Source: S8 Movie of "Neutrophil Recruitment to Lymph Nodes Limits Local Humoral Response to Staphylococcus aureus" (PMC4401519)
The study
The authors inject Staphylococcus aureus under the skin of mice next to the inguinal lymph node, film neutrophils in the node by intravital two-photon microscopy, and test what these cells do to the local antibody response.

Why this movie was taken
It is part of the description of neutrophil behaviour during live infection. The mouse is a bone marrow chimera in which all blood-derived cells express dsRed (red); the authors take the brightest, highly motile red cells to be neutrophils. Green is LAC-GFP, a live methicillin-resistant S. aureus strain expressing GFP. The related figure places the imaging in the interfollicular zone, 6 h after infection. There are four panels (A-D); white circles mark tracked neutrophils and thin lines are their tracks, added afterwards by software. Z depth 30 µm, scale bars 10 µm. The printed clock runs from 0:00 to 3:40 (min:s); the caption instead states stacks every 12 s for 60 min, so the frame interval is uncertain.

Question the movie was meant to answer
How do individual neutrophils move through the infected node, and what is their relation to the bacteria as they move?

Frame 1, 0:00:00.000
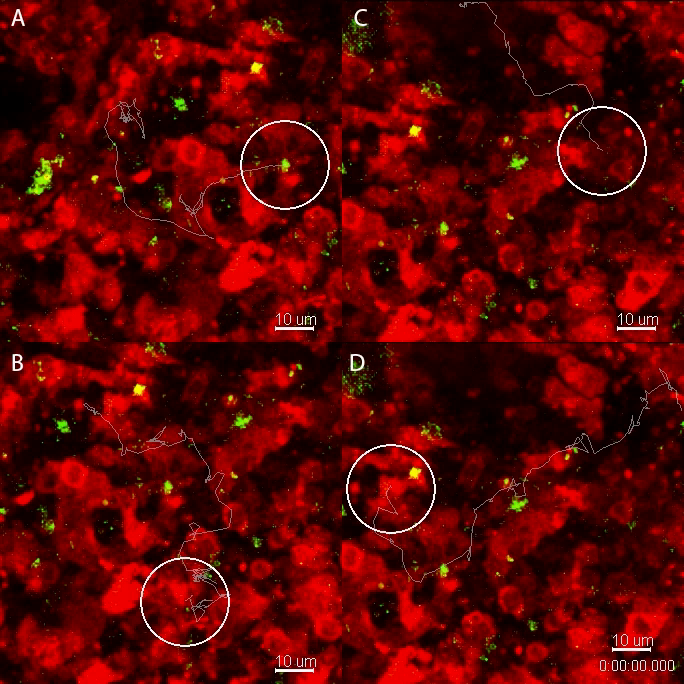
The infected lymph node is a filter on the lymph stream: bacteria draining from the skin are trapped, largely by resident macrophages, and neutrophils are recruited within hours. The interfollicular zone lies between B cell follicles, so neutrophils here could affect both bacterial clearance and the lymphocytes preparing an antibody response. The movie asks how they move and whether they seek, carry or pass by bacteria.

At 6 h, dsRed-expressing blood-derived cells pack the tissue. Since dsRed is not neutrophil-specific, the large irregular cells and the ring-like cells with dim centres probably include macrophages, dendritic cells and lymphocytes; motility must identify the neutrophils. GFP-expressing S. aureus is already dispersed through the node, as fine specks and as clumps several micrometres wide, too large for single cocci of about 1 µm. Some GFP coincides with dsRed, suggesting uptake or attachment, though 30 µm of depth could merely superimpose them.

The panels share landmarks, so the four neutrophils travel through overlapping tissue. The neutrophil in A begins at a bacterial clump, while the one in D begins near a strongly overlapping GFP–dsRed spot. Their pre-drawn tracks combine fairly direct runs with tight tangles, indicating migration interrupted by local searching or arrest, but this single frame cannot show what causes the pauses.

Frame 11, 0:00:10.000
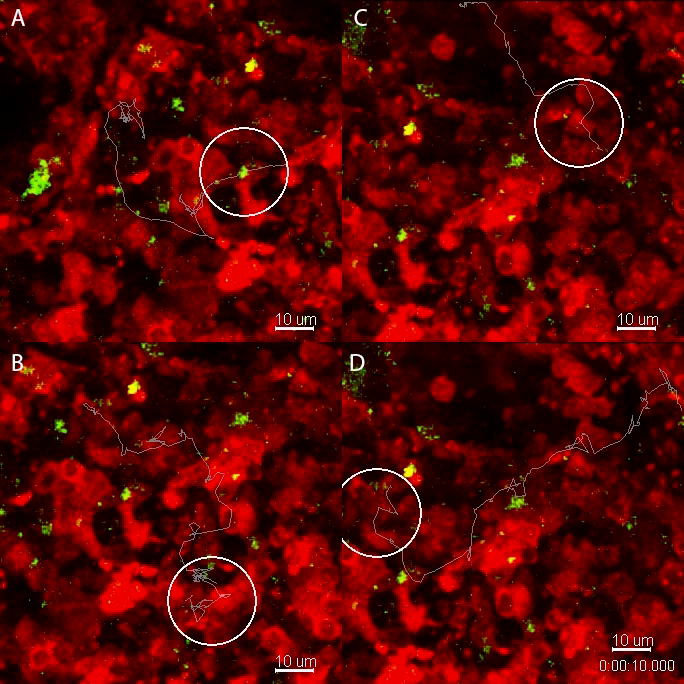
The neutrophil in A is moving with bacteria: its GFP clump shifts about 11 µm along the track while other GFP deposits, including the largest clump, stay nearly in place. Such selective displacement argues against tissue drift or passive bacterial movement, since S. aureus has no flagella. A's track is centred on the clump itself and no bright dsRed body clearly travels with it, so what the movie shows is moving bacteria; that the carrier is a neutrophil rests on the authors' tracking. It has probably engulfed the cocci, although a clump stuck to its surface is not excluded. The cargo therefore does not stop its carrier from crawling, presumably by actin-driven squeezing between neighbours.

The other neutrophils show no comparable cargo. C advances roughly 9 µm, while B makes short moves back and forth within its tangle, consistent with local searching. D moves away from the strongly overlapping GFP–dsRed spot, which stays behind, so that spot is probably in or on a less motile cell.

Taken literally, the clock gives about 66 µm/min for A, improbably fast for a neutrophil; 12 s per stack would give roughly 11 µm/min, a plausible speed.

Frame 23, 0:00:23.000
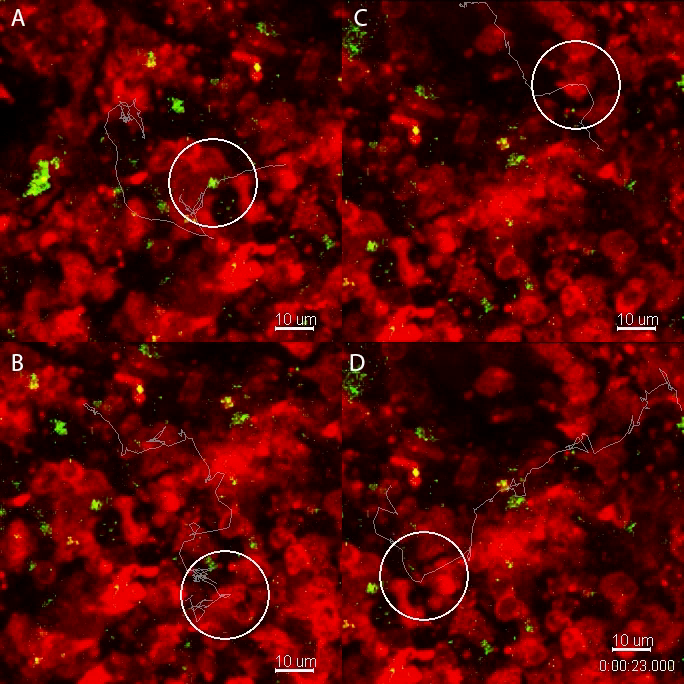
The cargo-bearing neutrophil in A keeps crawling but more slowly: its GFP clump travels another 8–9 µm along the track, still compact, while neighbouring deposits stay nearly in place. That longer co-movement strengthens the case for engulfed or firmly bound cocci, but persistent GFP cannot show whether they are alive.

D is the fast one, covering about 20 µm net. Panels C and D also show A's clump, and D passes within roughly 10 µm of it without stopping or visibly gaining GFP, so proximity to bacteria does not by itself arrest a neutrophil. C advances about 10 µm without obvious cargo, whereas B shuttles within its tangle for a net 4 µm, probably probing local cues.

Beside an immobile clump on D's future path, a GFP–dsRed spot appears and persists, perhaps uptake or a loaded cell arriving from another depth.

Each stack is shown twice, so this interval holds six steps. At 12 s per stack A's net speed falls from about 11 to 7 µm/min, while D's is about 17 µm/min.

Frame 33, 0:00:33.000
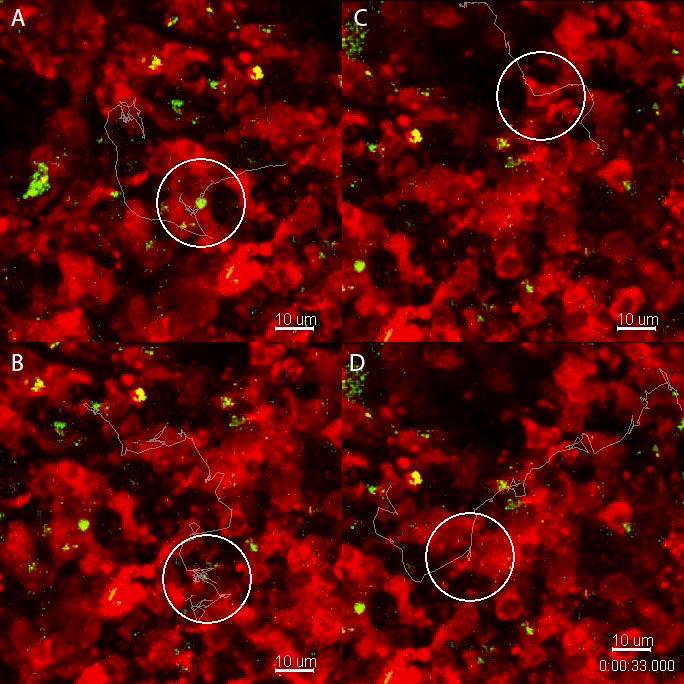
The four neutrophils alternate bursts and pauses rather than crawling steadily, and the pauses do not simply track bacteria. D, the clearest case, shifts about 11 µm between two successive stacks, then stalls within dense dsRed-positive cells, roughly 20 µm short of the GFP clumps on its future path. At 12 s per stack that leap is above 50 µm/min, beyond the 25 µm/min upper limit set for directed crawling in vaccinated lymph nodes (PMC6881817, averaged over 500 s). D has no distinct outline here, so the track may have hopped to another cell. The halts probably reflect repolarisation or crowding by neighbours, though host cues remain possible. C also advances mostly in one burst, about 10 µm net, leaving a small GFP spot behind.

A still carries its bacteria, creeping at first and then faster, about 6 µm in all. The cargo now looks rounder and brighter; it may have compacted or moved into better focus, and this is not evidence of bacterial growth or killing.

B leaves its lower tangle and moves about 6 µm to a patch of scattered GFP, where its track is again knotted. This is the first hint of searching near bacteria, but nothing shows capture.

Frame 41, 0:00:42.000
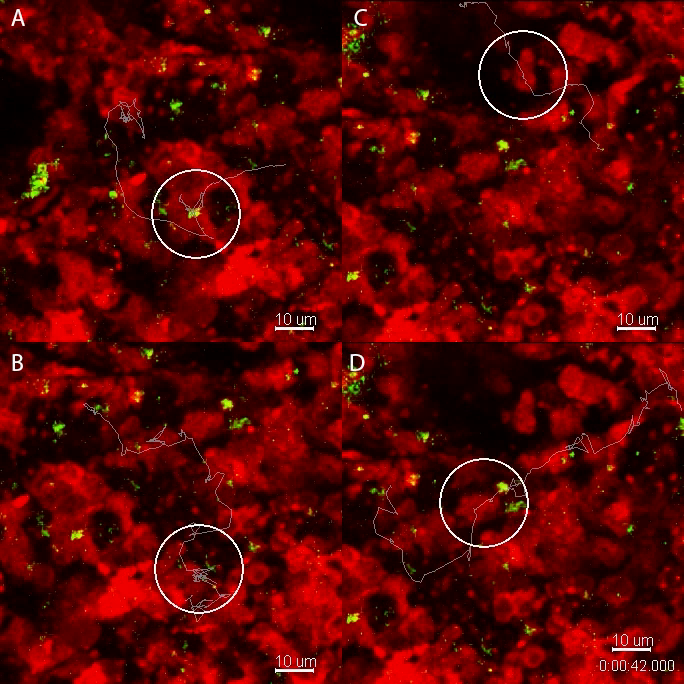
The D neutrophil is next seen clear of the dense cells and close to bacteria. Its tracked position shifts about 11 µm between two successive stacks, and soon a bright, rounded cell is plain there; it then advances a few micrometres more, ending about 8 µm from the two nearly immobile GFP clumps. A second leap of this speed could be a fast surge, a cell rising into view, or a track joining two cells, so attraction cannot be read from it. D shows no clear GFP uptake.

B shuttles a few micrometres within its knot at the scattered GFP. A compact GFP–dsRed spot comes into view about 8 µm away and moves some 4 µm toward it while the scattered GFP stays put. These bacteria are thus already travelling, probably with a motile cell, before they reach B's tracked position. C crawls steadily for about 7 µm into a dsRed-poor area, apparently as a compact, lobed cell, so crowding may matter less there.

A moves about 3 µm early and then nearly stops with its cargo. The GFP clump quickly becomes dimmer and looser, weakening the earlier idea that it had compacted. The strongly overlapping GFP–dsRed spot loses GFP at the same moment while D's clumps brighten, so a depth shift is likelier than killing.

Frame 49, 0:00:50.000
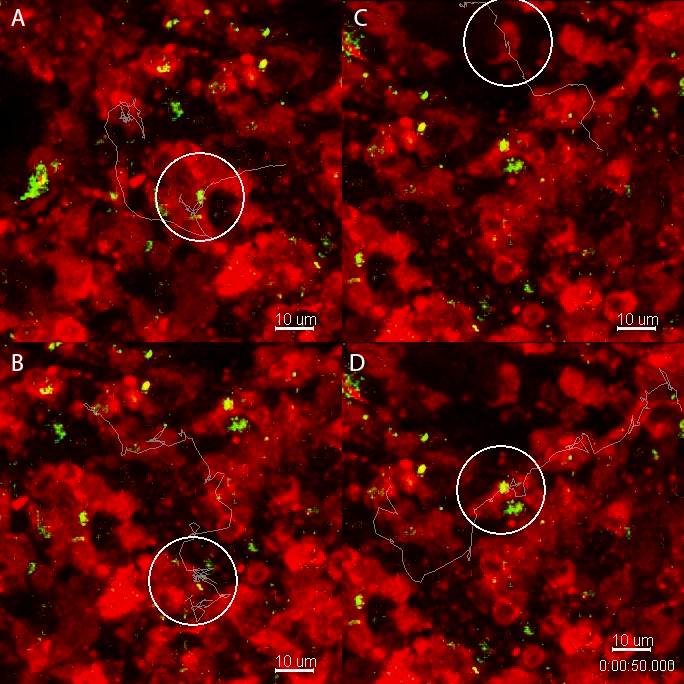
The D neutrophil reaches bacteria in this interval. It stretches from a rounded body into a long one along its track, advances about 5 µm, and now overlaps the upper GFP clump, with the lower clump some 5 µm away. This polarised advance of a clearly visible cell fits attraction, though one approach could be chance, and contact is not yet uptake: the clump has not moved with the cell.

A resumes with its cargo, crossing about 4–5 µm early and then stalling. A small GFP spot now sits near its earlier position, either shed or a separate deposit in view. The travelling GFP–dsRed spot moves another 4 µm or so and closes from 6 µm to about 2 µm of B, which slips only 3–4 µm back toward its lower tangle. Because the spot arrived moving, this is not B picking up a lodged deposit; it may ride in part of B, or in a second motile cell meeting it.

C crawls steadily for about 9 µm through the dsRed-poor area, changing shape and carrying no visible GFP, so sustained migration does not require cargo. A bright GFP spot returns beside the earlier dimmed GFP–dsRed spot, further favouring depth shifts over killing.

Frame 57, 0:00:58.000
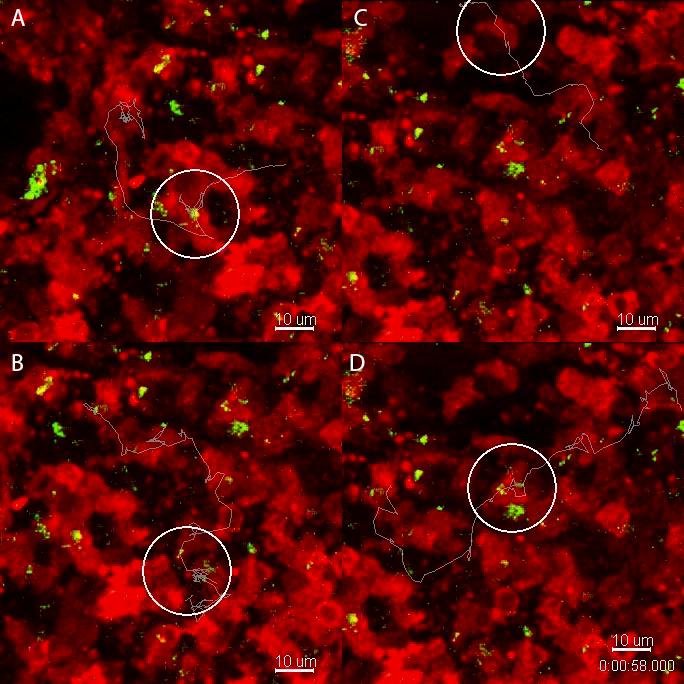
Two neutrophils may now be handling bacteria. D moves about 4 µm forward past the upper GFP clump, slips back about 2 µm and then dwells, its dsRed body filling the gap between the two clumps. The upper clump loosens from a compact spot into specks several micrometres apart, while the lower one stays bright and in place. D may be pulling the cluster apart or engulfing part of it; refocusing is possible, and uptake remains unproven.

The compact GFP–dsRed spot near B travels about 10 µm, slowly then faster, onto B's upcoming path, while the scattered GFP nearby stays put. It runs close past B's tracked position and ends about 5 µm ahead of it, whereas B shifts only 3 µm net in that direction. The bacteria may ride in B's leading part, or in another cell that is overtaking B.

A moves back about 5 µm within its tangle with its cargo, then stalls; the small GFP spot left behind persists, probably a separate deposit or shed bacteria. C, without visible cargo, slows to about 3 µm, so slowing does not require bacteria.

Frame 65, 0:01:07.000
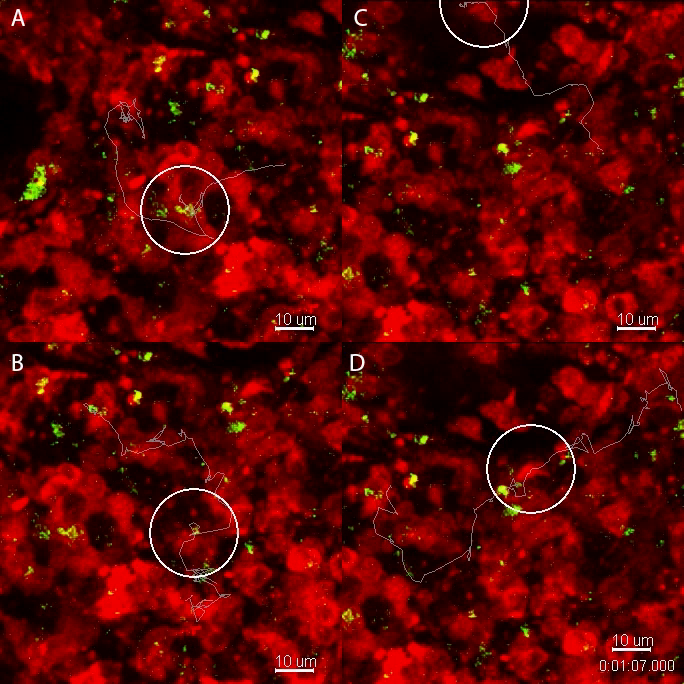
The D neutrophil abandons the two clumps it had been dwelling between, so contact with bacteria does not commit it to staying or to clearing them. It edges a few micrometres sideways, jumps about 6 µm, then creeps on as an elongated body along its track. Both clumps stay behind, the upper one compact and bright again, so the idea that D was pulling it apart now looks weaker. A few GFP specks near D's rear could be a small uptake, but their link to the cell is uncertain.

B and the travelling bacteria now share one position. B leaves its knot with a step of about 8 µm between two stacks, which lands on the compact GFP–dsRed spot already lying ahead; it overshoots slightly, hovers, and ends within about 1 µm of the spot, which has itself crept about 7 µm. The scattered GFP stays behind, so a motile cell is carrying one small portion of bacteria. Whether it is the same neutrophil that shuttled in the knot is uncertain, since so large a step could be the track passing to a loaded cell.

A shifts only about 3 µm, its GFP briefly compact and then granular again. C crawls steadily for 8–9 µm toward the edge of the field, without visible cargo.

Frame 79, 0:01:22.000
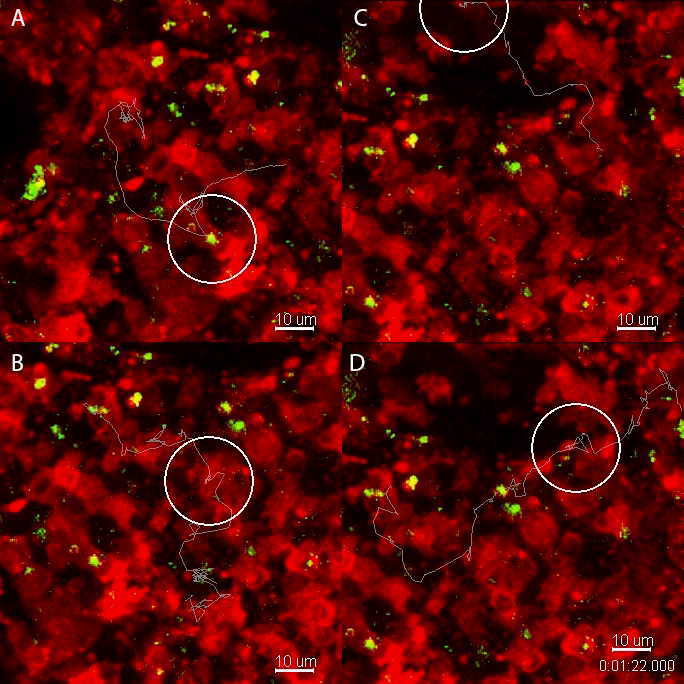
Cargo-bearing neutrophils are moving bacteria through the node, and B now supplies the strongest evidence. B crosses about 6 µm sideways, turns, and runs on for a path of over 20 µm (14 µm net overall) before halting. A small GFP–dsRed spot repeats both legs at its tracked position while neighbouring deposits stay put, so carriage by the cell now called B is well supported, although the moment of uptake was not seen. The spot is only faint at the end, which more likely reflects depth than killing.

A first drifts back about 4 µm, then reverses and runs about 12 µm with its cargo, which ends compact and bright again. Carrying bacteria therefore does not prevent repolarisation or fast crawling.

D stretches into a long body along its track and advances about 14 µm before slipping back slightly. Both clumps are now over 15 µm behind and no GFP clearly travels with it, making the suggested small uptake less likely. C creeps about 5 µm along the field edge, where its body is partly cut off.

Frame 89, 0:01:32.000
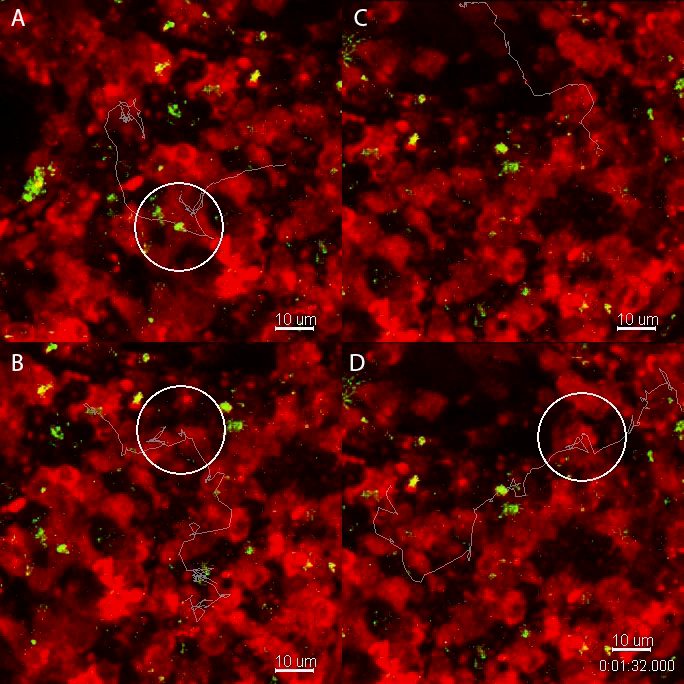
The neutrophils keep switching between arrest and migration, and A shows that cargo can be hauled repeatedly. A dwells at its turning point, then repolarises and runs about 9 µm with its GFP clump still compact. It ends roughly 7 µm from a loose GFP deposit that has not moved, with no visible second pickup.

B also pauses, then crawls about 15 µm, coming within 13–14 µm of the two clumps D visited earlier. The GFP–dsRed spot is distinct again and follows B for about the first 10 µm of this run, then fades as B goes on, while another stays behind. Its return after fading shows that loss of GFP from view does not mean loss of bacteria; carriage lasts at least until the spot fades and is uncertain afterwards. Several stationary deposits also change brightness, so depth may explain the loss better than killing.

D hardly advances, slipping back about 2 µm and then moving 4–5 µm; its long body gives way to a broader, dimmer profile, perhaps rounding before it repolarises. A small GFP spot beside it fades without travelling with it, so uptake is still unsupported. C leaves the field, ending its record without visible cargo.

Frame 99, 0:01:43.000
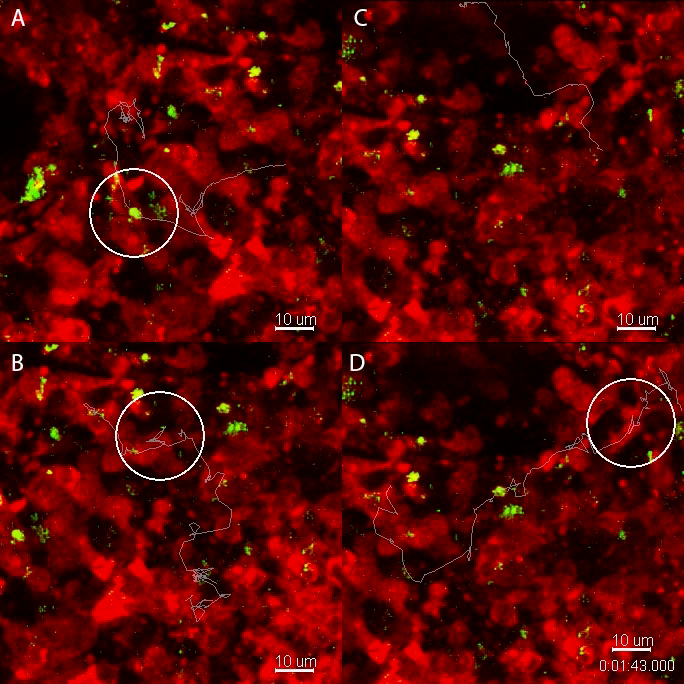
The cargo-bearing neutrophil in A now crawls past a bacterial deposit without visibly taking from it. It covers about 12 µm at a fairly even pace, coming within 2–3 µm of the loose deposit it had been approaching, and its GFP clump looks granular while alongside but is compact and bright again once past. The deposit lies behind it, unmoved and with no obvious loss. A neutrophil that already carries cocci may be less ready to take more, or the deposit may sit at another depth or inside another cell; a transfer of a few cocci would not be seen.

D dwells with little net movement, then repolarises: its rounded profile becomes a long curved body along its track and it advances about 14 µm. This supports the earlier guess of rounding before repolarisation. It ends about 10 µm from a stationary GFP spot and gains no visible GFP.

B hesitates, shifts about 7 µm in one quick step and then hovers. A faint GFP speck lies at its tracked position at the end, compatible with retained cargo, but its path is too broken to confirm that.

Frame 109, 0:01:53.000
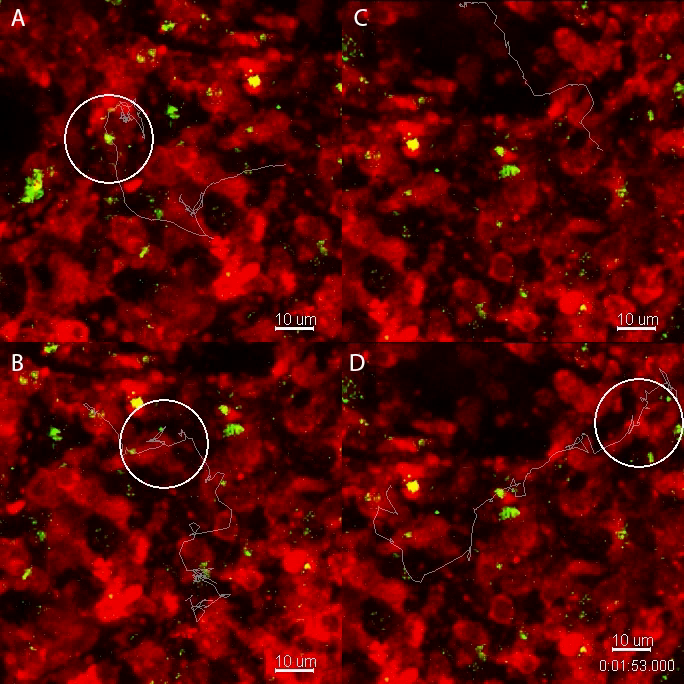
The neutrophil in A repolarises into its longest sustained run recently, covering about 20 µm: it starts slowly, then accelerates and keeps a nearly straight course. Its GFP cargo stays at the tracked position throughout, looking smaller at the end, so the bacteria do not prevent persistent migration. The shrinkage could be shedding or a change in depth, and killing cannot be inferred. A fainter GFP–dsRed spot appears to travel 7–9 µm ahead of the cargo. It could lie in A's leading part, with the clump toward its rear, or in another neutrophil taking the same route.

B and D are arrested rather than travelling. B shuttles 2–3 µm while the faint GFP speck beside it stays put, weakening my earlier suggestion that this speck was retained cargo. D slips back about 3 µm, recovers, and remains without convincing uptake. A clump beside B's path becomes brighter with stronger dsRed overlap, suggesting contact with or uptake by a host cell, although refocusing could explain it.

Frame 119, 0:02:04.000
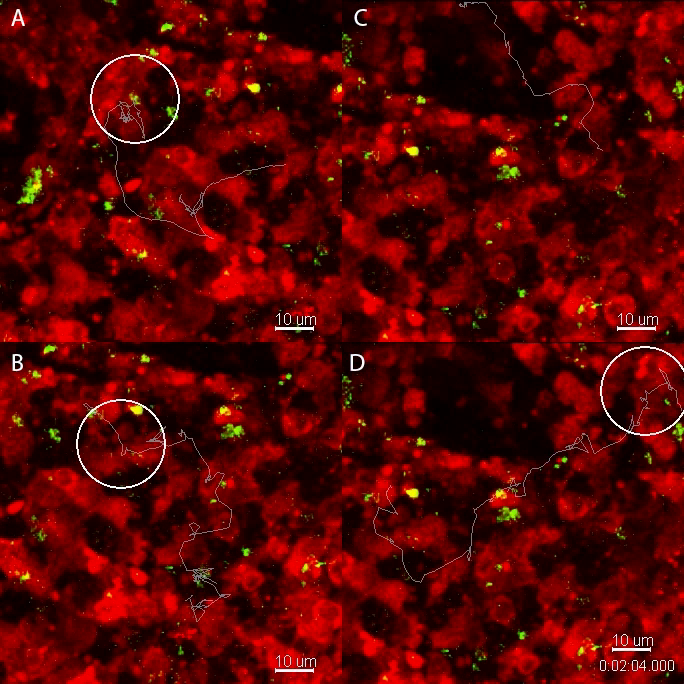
The A neutrophil ends its long run and changes to local searching: it covers about 9–10 µm quickly, pauses, then steps another 3–4 µm into the knotted part of its track. The leading GFP–dsRed spot and A's cargo converge as it arrives, leaving a loose, granular GFP patch. That makes two ends of one fixed cell less likely; A may have contracted or met another loaded neutrophil. A stationary GFP deposit lies about 9 µm away, so it could be searching near bacteria.

B leaves its arrest with a run of about 9 µm, then slows and hovers. The faint GFP speck stays behind, so it was not B's cargo, and continued carriage is now unsupported. D's tracked position moves about 8 µm, first quickly and then creeping, without visible uptake, but its bright elongated body divides from it: a bright dsRed body settles some 7–9 µm away, near a large GFP clump at the field edge, while the track continues over dimmer tissue. The original neutrophil may have stayed with the bright body, so D's identity is uncertain from here.

The upper clump D once visited gains more dsRed overlap, while the lower one beside it stays mostly GFP-only. An untracked blood-derived cell may be contacting or engulfing that clump, though refocusing remains possible.

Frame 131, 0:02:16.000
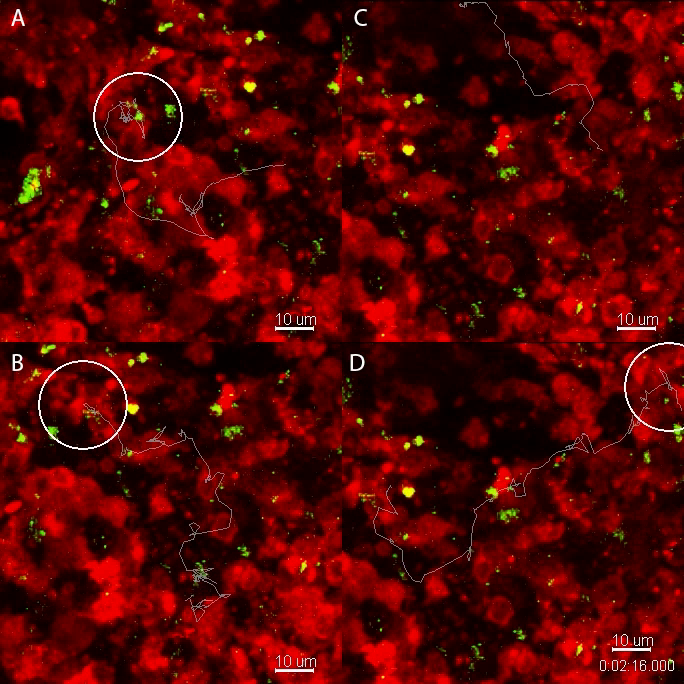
B ends its hovering by migrating into a patch of bacteria. It covers about 13 µm quickly, then slows over its last 2–3 µm, arriving beside a GFP deposit that was already there. The deposit now looks more mixed with dsRed, so B may be contacting it. Uptake is unproven, and attraction cannot be told from a chance route.

A steps about 4–5 µm back into the knotted part of its track, then dwells with a small GFP spot at its position. A second GFP spot separates to about 3–4 µm away, so the two that converged remain distinct: two loaded cells side by side, or two portions of bacteria in one. A still does not close the 8 µm to the neighbouring stationary deposit. D's track zigzags for a net 6 µm over dim tissue near a small GFP spot that does not travel with it.

A bright, untracked dsRed-positive cell stretches into a long, thin profile beside the upper clump D visited, and a bright compact body then abuts the clump, whose GFP sits at its edge. A crawling cell squeezing past would explain this and supports contact more than the engulfment suggested earlier, though the surrounding cells also change appearance, so depth drift contributes.

